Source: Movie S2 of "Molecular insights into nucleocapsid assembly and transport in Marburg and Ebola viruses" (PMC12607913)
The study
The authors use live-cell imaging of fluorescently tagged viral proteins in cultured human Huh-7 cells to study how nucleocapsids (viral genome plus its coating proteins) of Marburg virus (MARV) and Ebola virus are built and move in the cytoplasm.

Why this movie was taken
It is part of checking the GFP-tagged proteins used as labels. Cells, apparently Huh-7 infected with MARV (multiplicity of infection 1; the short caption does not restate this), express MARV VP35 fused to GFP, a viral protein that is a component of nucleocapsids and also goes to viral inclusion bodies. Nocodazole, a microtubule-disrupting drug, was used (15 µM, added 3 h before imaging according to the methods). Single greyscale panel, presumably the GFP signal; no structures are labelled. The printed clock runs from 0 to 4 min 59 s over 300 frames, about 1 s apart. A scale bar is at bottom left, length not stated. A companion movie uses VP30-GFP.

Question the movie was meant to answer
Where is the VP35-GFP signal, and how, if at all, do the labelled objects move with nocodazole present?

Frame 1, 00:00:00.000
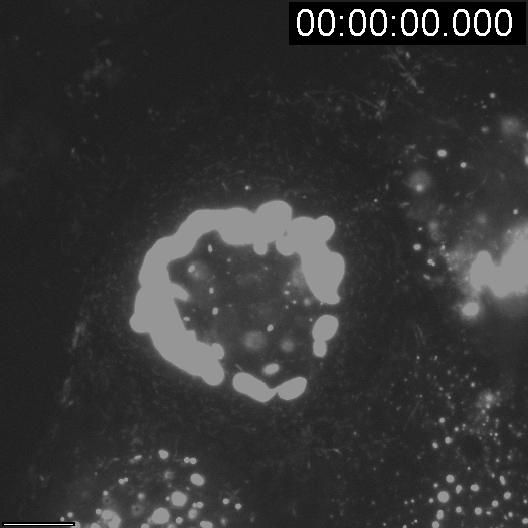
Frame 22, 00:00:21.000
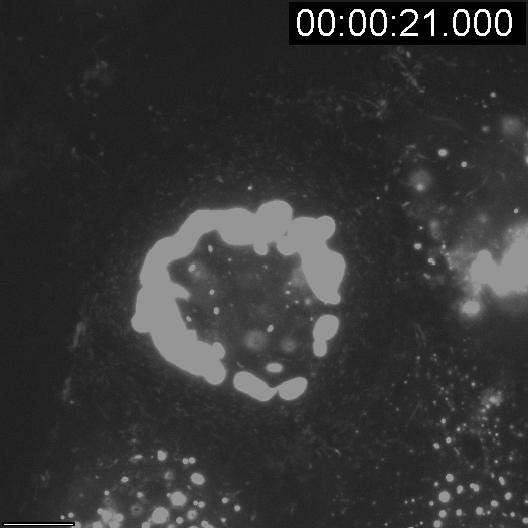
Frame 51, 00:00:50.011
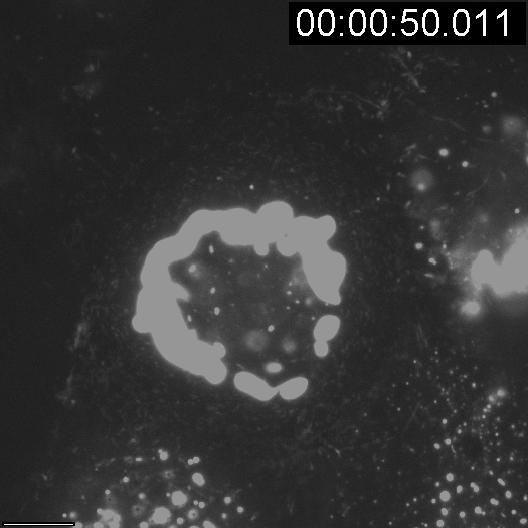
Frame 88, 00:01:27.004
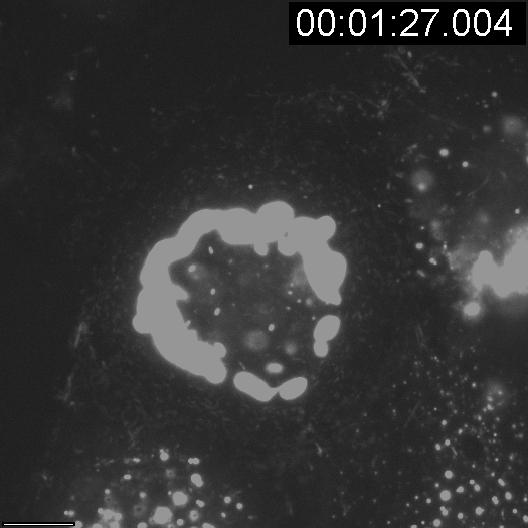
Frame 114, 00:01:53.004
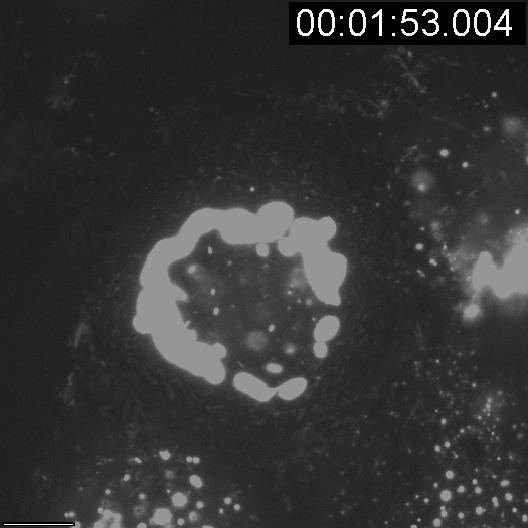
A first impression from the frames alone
Nucleocapsid-like VP35-GFP runs circle the inclusions, both ways, and seldom lead outward. According to the frame-by-frame notes, about 190 straight runs in nocodazole nearly all follow the ring contour, about equally in both directions. The contact sheets show the faint streaks but are too sparse to show the runs. Microtubule-independent, probably actin-driven transport is expected from other work; the tangential bias is not explained by the background. If nucleocapsids must reach the plasma membrane, a two-way circumferential path gives no net export. Possible explanations are perinuclear actin arcs, a thin cytoplasmic layer that confines the rods, or steric alignment of the rods along the inclusion surface. Nocodazole can itself raise RhoA activity and build actin bundles (known in other cells), so the drug may have created or strengthened these tracks. That would be a confound when the movie is used as a transport control.

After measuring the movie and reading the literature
Marburg nucleocapsid-like particles circle the nucleus both ways
In one Marburg virus-infected cell treated with a microtubule drug, small virus-like rods seen in one focal plane run mostly along circular paths around the central ring of viral factories, in both directions, a pattern the authors' own supplementary figure draws for the same cell.

The tests that would decide the cause cannot be run on these data: there is no F-actin label, no z-stack, no untreated movie and no ROCK inhibitor. What follows is one cell in one focal plane.

The observation is right for that cell. After drift correction, a time-coloured projection shows nested circular tracks just outside the inclusion ring. Tracking found 252 straight runs, against 6 and 2 with frames shuffled. Of these, 209 lay within 30 degrees of the ring contour and 7 beyond 60 degrees; the two senses had 118 and 91. A displacement map that needs no linking shows the same symmetric tangential wings, lost beyond roughly 7 um. Synthetic in-plane runs were recovered at 87% when tangential and 72% when radial, so tracking loss cannot make the bias, although inward runs were recovered at only 55%. That control says nothing about particles leaving focus.

The explanations are less secure. Steric guidance by the inclusions is unlikely, because the bias is as strong 30-60 px away as beside them. Nocodazole as the maker of the tracks is disfavoured: the authors' DMSO cells also carry concentric arcs, and length and speed are reported unchanged. Angles have not been compared with and without the drug, so strengthening remains open. The best account is actin-driven transport in a shell of cytoplasm, sampled by one plane. Actin dependence rests on the paper; my own zero in the cytochalasin movie is weak, since the same settings found only 7 runs in Movie S3 where runs are visible. Over the nucleus the evidence conflicts: 3 of 11 runs tangential here, 71% of 24 in Movie S1. Focal slicing alone remains a live rival. 'No net export' goes too far; mean radial gain is slightly outward and near zero.

Repetition is partial: 1 of 3 tracked movies. Movie S1 has a weaker bias, 69% of 61 runs, with a hand-drawn outline and 7 chance runs. Movie S3 does not show it.

The source paper already plots the pattern: the nocodazole panel of Fig S2C is this cell with concentric dotted trajectories. The passages read do not discuss direction. Related papers describe MARV nucleocapsids moving along the plasma membrane, Ebola nucleocapsids circulating around it, and unexplained variation in direction. What is added is the measured angle, the near balance of the senses and the distance limit. Legend and Methods disagree on drug dose, and legend and clock on frame interval, so speed is uncertain twofold.

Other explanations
1. Focal-slice bias alone (true 3D motion isotropic, outward runs leave focus): about 25%. For: widefield single plane, rounded cell; no control here reaches it. Against, weakly: the oblique runs detected lasted about as long (median 9 versus 10 frames) and moved as fast as tangential ones, but that test sees only runs that stayed in focus.
2. Nocodazole built or strengthened the circular tracks: about 12%. For: GEF-H1/RhoA activation on microtubule loss in other cells (abstracts only). Against: DMSO arcs in Fig S2B and unchanged length and speed in S2D. Angles were never compared between drug and DMSO, so strengthening is not excluded.
3. Steric alignment of rods on the inclusion surface: about 6%. Against: the bias is as strong at 30-60 px as at 4-15 px.
4. Tracking, drift or compression artefact: below 2%.
'No net export' is not established: radial gain is slightly positive (+1.0 +/- 0.56 px), inward runs are under-counted, and only one plane is seen.

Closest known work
Nearest: PMC12607913 (source, opened): the same cell drawn with ring-like trajectories; no angular analysis seen. What is left as new is only the measured angle, the near balance of the two senses and the distance limit.
PMC4199773 (passages opened): MARV nucleocapsids move from centre to margin and along the plasma membrane. Same: long runs parallel to a surface. Differs: membrane, not inclusion ring; outward step stressed; no nocodazole.
PMC12428937 (passages opened): EBOV nucleocapsids 'circulate both toward and around the plasma membrane' and move both ways through cell bridges. Differs: virus, location, not quantified by angle.
PMC6923871 (passages opened): MARV-like structures move in varied directions, cause unclear; nocodazole leaves transport unchanged.
PMC12886712 (passages opened): MARV tracks, 1.62% beyond 5 um; no angle in passages read.
PMC7407605, PMC9333320 (passages opened): actin tails and straightness; review. No circumferential bias in passages read.

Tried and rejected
Linking artefact: rejected by frame shuffling (6 and 2 runs) and a linking-free displacement map. Angle-dependent tracking loss: rejected for in-plane runs by injection, but inward recovery was only 55%. Steric alignment: disfavoured by the distance profile. Nocodazole as necessary cause: disfavoured by DMSO panels. Focal escape: tested only indirectly, not rejected. Results against or weak: S3 3 of 7 tangential and S4's zero weakened by the low S3 yield; S1 shuffles 4 of 7 tangential and S1 over-nucleus runs 71% tangential; main over-nucleus only 11 runs. S3 and S4 used a higher spot threshold (6 versus 4 times noise), as did S1, so counts are not comparable with the main movie. A check returned nothing and was rerun as checks. A last search on perinuclear actin was refused; no calls remained.

